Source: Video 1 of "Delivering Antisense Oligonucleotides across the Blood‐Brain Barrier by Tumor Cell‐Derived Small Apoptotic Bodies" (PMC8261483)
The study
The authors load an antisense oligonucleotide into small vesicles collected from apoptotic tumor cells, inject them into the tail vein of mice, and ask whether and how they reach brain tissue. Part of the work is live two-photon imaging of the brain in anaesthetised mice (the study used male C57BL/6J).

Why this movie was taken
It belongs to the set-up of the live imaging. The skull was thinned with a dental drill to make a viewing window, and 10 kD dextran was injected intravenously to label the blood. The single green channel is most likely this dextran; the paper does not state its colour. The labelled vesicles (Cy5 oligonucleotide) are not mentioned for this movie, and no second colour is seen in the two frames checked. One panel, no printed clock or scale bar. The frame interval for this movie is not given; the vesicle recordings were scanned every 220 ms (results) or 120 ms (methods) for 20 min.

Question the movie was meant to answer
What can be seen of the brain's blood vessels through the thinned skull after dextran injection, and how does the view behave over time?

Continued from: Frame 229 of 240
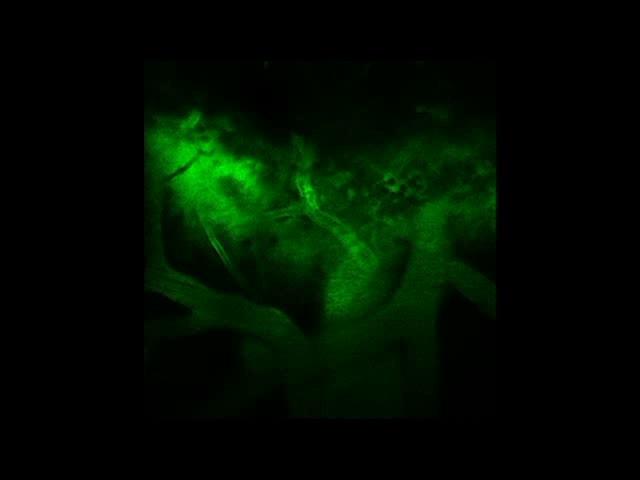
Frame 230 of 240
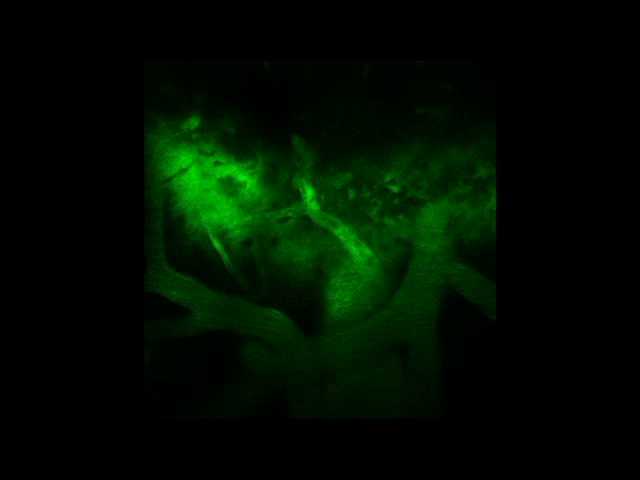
The tissue springs back in a single step from its displaced depth, probably as a breath ends, and the same scan catches more plasma in the narrow branched vessel. In the dextran-rich patch, the cleft's inner end fades and the small oval dark body returns, so this is the plane seen at frame 217 and before. The patch's upper margin dims as its lower margin brightens, which fits a tilted plane through existing dextran rather than spread. Near the large branching trunk, the dextran-rimmed cells lose their round outlines.

Downstream of the branch point, the lumen becomes about a fifth brighter towards the wide segment than when the tissue last held this depth, at frame 217, and the segment above the branch point brightens too. Because the tissue plane matches, plasma replacing red cells explains this better than focus. The red-cell-rich spell that began around frame 97 to 103 is therefore probably ending. The trunks do not brighten in the same way, so the change is local.

The side branch changes from paired lines to a fuller lumen that can again be followed to the patch's edge, so it remains open, and its own signal is back near its early level. The trunks keep their calibre.

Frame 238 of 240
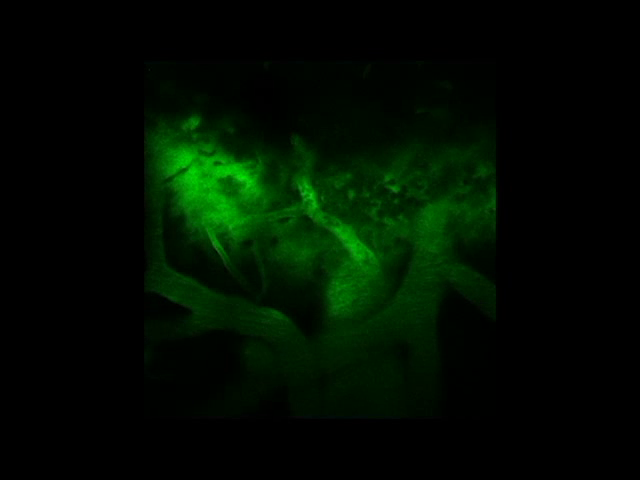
A few more red cells probably enter the segment above the branch point after the plasma-rich filling at frame 230. At first the blood and tissue are unchanged, because one scan is held. Then the bright lumen above the branch point breaks into a honeycomb of small dark gaps outlined by dextran, and more gaps appear just downstream, while filling towards the wide segment stays bright and smooth. The vessel as a whole therefore remains plasma-rich. The large dark area, the cleft and the dark cell beside the side branch do not move, so changing blood content explains this better than focus, though its direction stays hidden.

The thin loop also comes back into view without any shift of the tissue, so fuller filling with plasma is the likelier reason. It can be followed almost to the large trunk, where it meets the lower end of the thin vessel, so the two may be limbs of one hairpin. That hairpin may join the vein or only pass over it. The side branch keeps paired lines, so it remains open.

The trunks keep their calibre and the patch does not spread. Late in the recording, the vessels remain trackable and apparently perfused, with no visible growing leak.

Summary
Labelled plasma outlines the lumens of vessels beneath the thinned skull, and red cells appear as dark gaps because they exclude dextran. The 240 frames hold only about 40 scans, each shown for roughly six frames, so near-identical frames (85, 183, 219, 229) repeat one scan and say nothing about stopped flow. The scan interval is unknown; consecutive scans at the 120 to 220 ms used for the vesicle recordings would make this about 5 to 9 seconds. Broad trunks, probably pial or dural veins, keep their calibre from frame 1 to 238. A narrow branched vessel opening into a wide segment changes its pattern with each scan while the tissue around it hardly changes, so blood is flowing. It also has a long, probably red-cell-rich spell: its lumen dims by about a fifth from frames 97 to 103, with the side branch, and recovers by frame 230. The tissue jumps in depth for one scan at a time (80, 91, 181, 211, 223), probably with breathing, and drifts slowly from frame 97 to 127. A dextran-rich patch outside clear vessels, present from frame 1, never visibly spreads.

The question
The movie answers this partly. Large trunks, a branched vessel and several thin vessels can be seen through the thinned skull and found again throughout (frames 1, 85, 157, 217, 238). The view returns after each brief jump, though the slow drift leaves a slightly different plane. Lumen content that changes while nearby tissue holds still (58, 103, 157, 230) supports continuing flow. Its direction and speed are not measured; dimming near the branch point one scan before the stretch downstream only hints at flow toward the wide segment. The tissue shows no growing leak. Another recording of the study, covering several times more scans, shows signal around vessels roughly tripling, so a rise that large would be visible, but a slow leak could be missed here. The movie cannot separate arteries from veins, prove that the vessels belong to cortex rather than dura or skull, or test the blood-brain barrier. It shows no vesicles.

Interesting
1. Dextran bathes round, dark cells in the patch and in the mottled area near the large branching trunk (frames 1, 181). These may be leaky dura or skull marrow, or drilling injury. Dural vessels are known to be relatively leaky [PMC5595162], and intravenous dextran enters calvarial marrow [PMC7156750]. Confidence is moderate for tissue outside the brain. Second-harmonic imaging of bone and collagen, a depth stack, CD45 labelling and an undrilled control would test it.

2. The side branch can be followed to the patch's edge (frames 88, 230). It may connect that tissue with the branched vessel, offering vesicles a route that bypasses brain endothelium. Confidence is low, because it may only cross. A depth stack with labelled endothelium and line scans would show connection and flow direction.

3. The narrow vessel and side branch dim together for about 20 scans and then recover, while the trunks do not follow (frames 97 to 230). A locally higher share of red cells would do this, and paired bright lines around darker cores (61, 85, 217) may be plasma sleeves around such columns. Confidence is moderate for blood content and low to moderate for sleeves, because slow drift and dextran at the wall could contribute. Labelled red cells, a wall label and line scans with a depth reference would separate these.

